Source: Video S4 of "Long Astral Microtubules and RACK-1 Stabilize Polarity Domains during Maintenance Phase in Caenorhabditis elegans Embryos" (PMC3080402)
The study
The authors use RNAi and live spinning-disk confocal imaging in one-cell Caenorhabditis elegans embryos to ask whether the scaffolding protein RACK-1 and astral microtubules play any part in cortical anterior-posterior (PAR) polarity.

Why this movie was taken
It is the RACK-1 knockdown member of a pair; the other is an untreated control. The embryo comes from a worm fed bacteria expressing rack-1 double-stranded RNA and expresses GFP-PAR-2, used as the marker of the posterior cortex. Single panel, one greyscale channel; bright signal is GFP-PAR-2. Anterior is left, posterior right. Each frame is a maximum projection of 4 cortical slices 0.5 µm apart, so it shows the embryo surface rather than a mid-section. Frames are 20 s apart (117 frames, about 39 min by that interval), played at 7 frames per second. 63× objective. No clock or scale bar is visible in the first and last frames.

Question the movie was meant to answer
When RACK-1 is depleted, where is GFP-PAR-2 on the cortex, and does the size, position or brightness of the area it occupies change over the course of the first cell cycle and division?

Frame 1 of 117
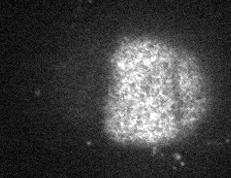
The one-cell embryo divides its cortex between two antagonistic groups of proteins: PAR-3, PAR-6 and the kinase PKC-3 at the anterior, PAR-2 and PAR-1 at the posterior. In normal embryos, a cue from the sperm-derived centrosome starts polarity; actomyosin flow carries anterior PARs away while PAR-2 loads onto the posterior membrane. PKC-3 phosphorylation keeps PAR-2 off the anterior, and PAR-1 helps exclude anterior PARs from the posterior, so the boundary settles near mid-embryo before an unequal division. RACK-1 has been linked to dynactin and to membrane recycling, so its loss could alter astral microtubules or cortical traffic; the experiment asks whether the PAR-2 domain then shifts, resizes or fades.

Here the embryo has already broken symmetry: GFP-PAR-2 reaches past mid-embryo, filling roughly 60–65% of the visible length, and drops steeply to near background toward the anterior. That fraction is approximate because the unlabelled anterior end is faint and may curve out of the slices. RACK-1 depletion, to whatever extent RNAi achieved it, has therefore not prevented a posterior domain from forming. PAR-2 is mottled, consistent with uneven membrane clustering, though noise adds to the grain. A dimmer band crosses the domain near the posterior pole, probably where a shallow cortical fold dips below the imaged slices. No division furrow is evident at the domain edge, but the exact cell-cycle stage cannot be read from PAR-2 alone.

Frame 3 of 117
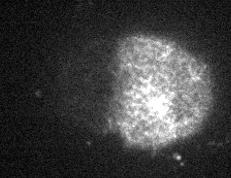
The posterior cortex is remodelling quickly while the embryo stays polarised. The dim band across the PAR-2 domain is gone within 20 s and the posterior flank rounds out, which fits the transient fold suggested earlier better than a stable gap in PAR-2 loading. In the next 20 s, GFP-PAR-2 concentrates into one intense patch in the middle of the domain, while much of the surrounding cortex looks dimmer.

Binding of new protein from the cytoplasm would have to be unusually local and fast to explain this. A pulse of actomyosin contraction, drawing PAR-2-bearing membrane together or bunching it into folds, is more likely. Myosin is not labelled, though, and cortex bulging into the imaged slices could add to the signal.

The domain edge has also become uneven, retreating toward the posterior along one flank and leaving faint PAR-2 behind. This is probably local deformation of the boundary: the anterior remains nearly free of PAR-2, so its exclusion there persists despite RACK-1 RNAi.

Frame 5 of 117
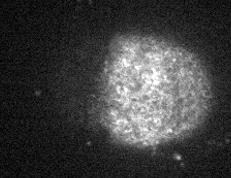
The posterior cortex is relaxing from its local contraction, and the PAR-2 domain is moving its front anteriorly. The intense GFP-PAR-2 patch breaks up within 20 s, while a weaker concentration appears elsewhere in the domain; 20 s later PAR-2 is spread more evenly in small clusters. Such brief, shifting patches support pulsed cortical contraction, or bulging into the imaged slices, over stable sites of PAR-2 loading.

The boundary advances mostly in the last 20 s and becomes straighter, with PAR-2 now dense where it had been faint along the retracted flank. The posterior end of the domain barely moves, so whole-embryo drift does not explain this. Stretched cortex recoiling could carry PAR-2 forward, and fresh membrane binding could add to it, but these frames cannot separate the two. Because the edge had just retreated, this may be partly recovery rather than lasting growth. The anterior cortex still excludes PAR-2 under RACK-1 RNAi.

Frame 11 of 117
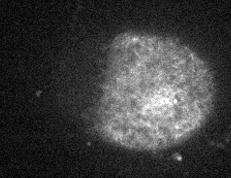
The posterior cortex keeps contracting in brief pulses, while the PAR-2 domain largely holds its extent. GFP-PAR-2 gathers into an intense patch, loses it within about 20 s and concentrates elsewhere, repeatedly over these two minutes. Bulk measurements in other zygotes put PAR-2 turnover on the membrane at a few minutes, although single-molecule tracking has suggested lifetimes near 1 s for many molecules [PMC10238861]. If the slower pool dominates the signal, ordinary unbinding should not erase a patch this fast, which favours actomyosin bunching or lifting membrane into the imaged slices. The pulses are undersampled at 20 s, so patches cannot be followed as moving objects. The dim, notched band near the posterior pole also returns and disappears, further supporting a transient fold.

The boundary tilts as PAR-2 advances along one flank, then that front partly fades back; the opposite flank gains no lasting ground. This probably reflects uneven cortical flow or deformation, with little net growth. Ongoing pulsing suggests polarity establishment, though PAR-2 alone cannot stage the cell. PAR-2 remains excluded from the anterior.

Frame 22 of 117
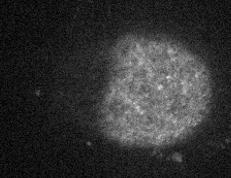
The posterior cortex is calming only gradually: its contractile pulses weaken while the PAR-2 domain holds its place. The intense GFP-PAR-2 patch disperses within 40 s, but broader, weaker concentrations keep forming and dissolving for about three more minutes, the last of them beside one flank just 20 s before the end. Only then does PAR-2 lie in a fine, even mottle with small short-lived spots, perhaps membrane folds or clusters. In other C. elegans zygotes, a finer punctate actomyosin network replaces the contractile cable network as establishment gives way to maintenance [PMC3785961]. The embryo is probably nearing that transition, though neither myosin nor pronuclei are labelled.

The boundary straightens, retreats slightly along one flank, then tilts forward there again, ending close to where it began. Its persistence as pulsing fades fits mutual exclusion by anterior and posterior PARs, which still appears effective under RACK-1 RNAi. PAR-2 dims by about a fifth. Only one of the spots outside the embryo fades with it, so bleaching is not demonstrated, but the untreated control dims at least as much before its own domain changes size, so the loss is not evidence of a RACK-1 effect.

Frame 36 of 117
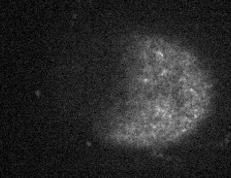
The PAR-2 domain is pulling back from mid-embryo along part of its front. Over nearly five minutes the boundary first drifts only slightly; in roughly the second half, GFP-PAR-2 clears from its middle stretch and then, most clearly in the last 40 s, from one flank. The other flank stays forward, leaving a slanted, inward-curved edge. The posterior pole barely moves, so the embryo has not simply drifted.

This probably reflects local boundary adjustment: cortical flow could carry PAR-2 posteriorly, or anterior PKC-3 could promote its release. In other zygotes, the boundary is corrected during maintenance phase in this way. A twist or slight sinking of the cortex out of the imaged slices could also contribute, and dimming makes the faint edge seem to retreat further.

Small, short-lived PAR-2 spots reappear without the earlier large patches, so some cortical or membrane remodelling continues. No division furrow is evident, and under RACK-1 RNAi PAR-2 has not spread anteriorly.

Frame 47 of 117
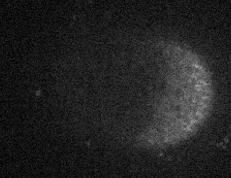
The PAR-2 domain is shrinking toward the posterior pole along its whole front, so the local boundary adjustment suggested earlier now looks too limited. Over about 3.7 minutes the edge first softens and shifts little; the middle then clears, and in roughly the last 80 s GFP-PAR-2 withdraws fastest, including from the flank that had stayed forward. The posterior pole stays put while the domain narrows to a crescent, losing nearly 40% of its area in this interval.

Anterior PARs have probably expanded posteriorly, with PKC-3 releasing PAR-2 from membrane it had held, perhaps helped by posterior-directed flow. Retreat is not in itself a sign of RACK-1 loss: the paired untreated control also contracts to a crescent before dividing, losing about 45% of its area. In companion mid-plane movies, both a control and a RACK-1 RNAi embryo move their PAR-2 front posteriorly by up to about 15% of embryo length as the spindle forms, so this is probably a normal mitotic shift of the boundary. Any RNAi effect would lie in its depth or pace.

Retained PAR-2 looks no denser overall, which argues against simple compression by flow, though bleaching could mask some enrichment. Deeper slices would also favour the posterior rim and may exaggerate the crescent, but would not readily explain retreat along both flanks. No division furrow is evident.

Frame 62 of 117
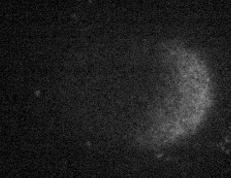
The PAR-2 domain stops shrinking and then partly recovers. Over the first 100 s or so, GFP-PAR-2 continues to withdraw and dims to a thin crescent around the posterior pole. The front then changes little for about two minutes. In the last minute or two, PAR-2 becomes stronger and both flanks extend forward again behind a soft, graded edge, while the middle stays well behind its earlier position.

Bleaching cannot produce this recovery. Anterior and posterior PARs have probably reached a new balance, with some PAR-2 rebinding membrane where PKC-3 activity is low, although a change in cortical depth could alter both brightness and width. The earlier retreat therefore looks self-limiting, not a progressive loss of posterior identity after RACK-1 RNAi.

Brief PAR-2 spots appear at different sites and vanish within about a minute, suggesting small folds or clusters without the earlier large contractions. No furrow is evident, and the anterior remains clear of PAR-2.

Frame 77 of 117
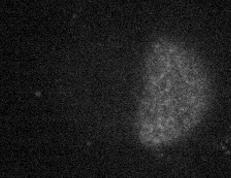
The PAR-2 domain largely recovers as the zygote probably nears division. Over the first 200 s or so, PAR-2 spreads anteriorly through the middle of the crescent, continuing the recovery noted earlier. During the next minute the faint forward tails on both flanks disappear and the front straightens. In the last 20 s the front steps forward, leaving a slightly tilted edge with a rounded corner at one flank. The domain is now back to about two-thirds of its largest area.

The untreated control passes through much the same sequence: its crescent fills in and its front straightens within a minute or two of an abrupt PAR-2 brightening and a sharp cleavage border. In companion mid-plane movies, the PAR-2 front also moves back toward mid-embryo as the anaphase spindle elongates. This embryo is therefore probably in anaphase, but its edge is only modestly steeper than before, so a furrow is not yet shown.

PAR-2 is now spread more evenly rather than concentrated at the posterior rim. Rebinding of PAR-2 as the balance with PKC-3 shifts, cortical flow toward the future furrow, or a rounding cell presenting more surface to the imaged slices could each contribute. Despite the earlier retreat, RACK-1 RNAi has not prevented PAR-2 from re-forming a broad posterior domain, and the anterior stays clear.

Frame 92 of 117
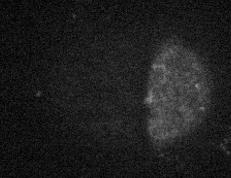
The posterior cell is probably being separated from its anterior sister, with PAR-2 kept on the posterior side. The PAR-2 front bulges anteriorly over about two minutes while its edge steadily steepens. GFP-PAR-2 then brightens across the domain, by about a fifth over a minute or so, and the front becomes a smooth, sharp curve by about 200 s, good evidence for a furrow or new cell border. The untreated control brightens in the same way as its cleavage border appears, so this surge is probably part of normal cytokinesis: cortical flow toward the furrow could concentrate PAR-2, or a rounding cell could press more membrane into the imaged slices.

The posterior cortex also becomes contractile again: patches of PAR-2 appear near the pole, then mid-domain. Around 240 s a bright line runs back from a kinked front, along the anterior-posterior axis. A constricting ring would wrinkle cortex in this direction, so a furrow-associated fold is likely, though myosin is unlabelled. The line is gone within a minute, leaving small spots and streaks, some at the border.

The front meanwhile shifts posteriorly by nearly a tenth of the visible embryo length while the pole stays put, perhaps as ingression pulls membrane out of the imaged slices, and PAR-2 fades again to about 70% of its peak. No PAR-2 domain forms anteriorly despite RACK-1 RNAi.

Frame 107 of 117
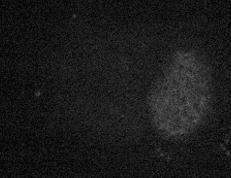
P1, the probable posterior daughter, keeps changing shape while retaining PAR-2 across most of its visible surface. The spots and streaks from the presumed furrow fade over about 100 s, leaving an even, grainy mottle, so that burst of contraction seems to have passed. The front, smooth and straight at first, then deforms: by about 140 s GFP-PAR-2 bulges forward over one flank and the middle while the other flank steps back. It evens out, withdraws posteriorly by about 260 s, then juts forward again on the opposite side as the first flank recedes. The untreated control's front also becomes lumpy after division, so this restlessness is not clearly a RACK-1 effect.

The pole and the spots outside the embryo stay put, so drift cannot explain this. Two cells pressing and rounding against each other would probably move their contact this way. P1 re-establishing its own polarity could also clear PAR-2 from its anterior flank, but without a membrane marker the two cannot be separated. The domain ends somewhat smaller and about a quarter dimmer. Most of the dimming comes in the first 160 s and then nearly levels off, so steady bleaching is a poor explanation; PAR-2 leaving the membrane, or membrane rounding out of the slices after the cytokinetic surge, is likelier. The control dims after its own surge as well. The anterior still shows no PAR-2 domain under RACK-1 RNAi.

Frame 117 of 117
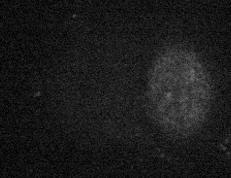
P1, the probable posterior daughter, is rounding up, and GFP-PAR-2 still covers most of its visible surface. Its front is lumpy at first. One flank then fills forward while a corner at the other flank extends over the first minute and draws back by about 160 s, leaving a smooth oval. Relaxation of cell shape probably explains this better than PAR-2 clearing from P1's anterior side, which the previous note left open: no lasting clearance appears, though P1 may not have reached that stage.

Two small PAR-2 spots last about a minute near the end while the surroundings stay even. They may be membrane folds, clusters or vesicles; no large contractions accompany them. PAR-2 brightness is steady throughout, so bleaching is slow at this stage.

Under RACK-1 RNAi, PAR-2 thus formed a posterior domain, shrank toward the pole, recovered before probable division, and ended in the posterior cell, never forming an anterior domain. The untreated control goes through the same retreat and recovery. The RNAi embryo's retreat is deeper, to about 40% of its largest area against 55%, and its recovery less complete, but P1 ends with a similar share of the embryo's length, about 40%. One embryo of each cannot show whether those differences come from losing RACK-1.

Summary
The zygote keeps two antagonistic PAR groups apart: anterior PKC-3 drives PAR-2 off the membrane, while PAR-2 and PAR-1 protect the posterior. Contractile cortex moves and deforms these domains. This RACK-1 RNAi embryo is already polarised at 0 min, with GFP-PAR-2 filling roughly 60–65% of the visible length. Until nearly 7 min, PAR-2 gathers into short-lived patches, strongest in the first 3–4 min, probably through actomyosin pulses; the cortex then calms, probably as maintenance begins. PAR-2 withdraws, first locally by 11:40 and along its whole front by 15:20, leaving a posterior crescent that shrinks until about 17 min. It re-extends from about 19 min and forms a broad, straight-fronted domain by 25:20, probably in anaphase. Around 27–28 min PAR-2 brightens by about a fifth and its front sharpens; patches and a fold-like line follow at 28–30 min, then a smooth border, suggesting cytokinesis. PAR-2 stays on the probable P1 cell, which rounds into an oval by 38:40. Neither furrow nor myosin is labelled.

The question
PAR-2 is always posterior and never forms an anterior domain. Its area changes: it is largest through about frame 27, contracts to a crescent in frames 36–52, with a mid-front length about half its earlier one at frame 47 and under 40% by frames 52–57, then recovers to about 70% of its largest area by frame 83. It ends smaller than it began, on probable P1 (frames 92–117). The posterior edge hardly moves, so the front makes the change. PAR-2 dims overall, but not steadily: it is level for several minutes before division and again near the end, so bleaching alone does not explain its course. The untreated control also dims, retreats, recovers and divides, so retreat itself is not a RACK-1 effect. What differs is degree: the RNAi domain starts larger relative to visible length (control about 45–55%), falls to about 40% of its largest area (control about 55%), takes about twice as long to retreat and recovers less. With one embryo of each, and possible differences in tilt and focal depth, the movie answers where PAR-2 is, but only suggests that its size is less stable.

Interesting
1. The PAR-2 domain shrinks, then re-expands before division, in both this embryo and the control. Companion mid-plane movies show a smaller shift in the same directions, outward as the spindle forms and back during anaphase. Mitotic changes in PKC-3 activity or cortical flow may drive it, and focal depth may exaggerate it. I am confident of the sequence, less so of the cause or of any RACK-1 contribution. Mid-plane imaging of PAR-2, PAR-6 and histone in many control and RNAi embryos would test it, with PKC-3 inhibition during retreat.

2. PAR-2 patches appear in two episodes, early and around probable cytokinesis, separated by a quieter period. They may report myosin contraction bunching membrane rather than PAR-2 binding. The control has early patches too, but at division it shows a bright band along the border rather than patches near the pole and a fold. I am moderately sure. Imaging PAR-2, myosin and a membrane marker every 1–2 s would separate these.

3. During retreat, one flank of the front lags, leaving a slanted boundary (frames 36–47); the control's crescent is more symmetric then, but its front also slants just before division. Chiral cortical flow or an off-centre spindle could bias PAR-2 release. I have low confidence, since tilt in the slide could mimic it. Three-dimensional imaging with flow tracking and spindle markers, repeated across embryos, would show whether its side is consistent.

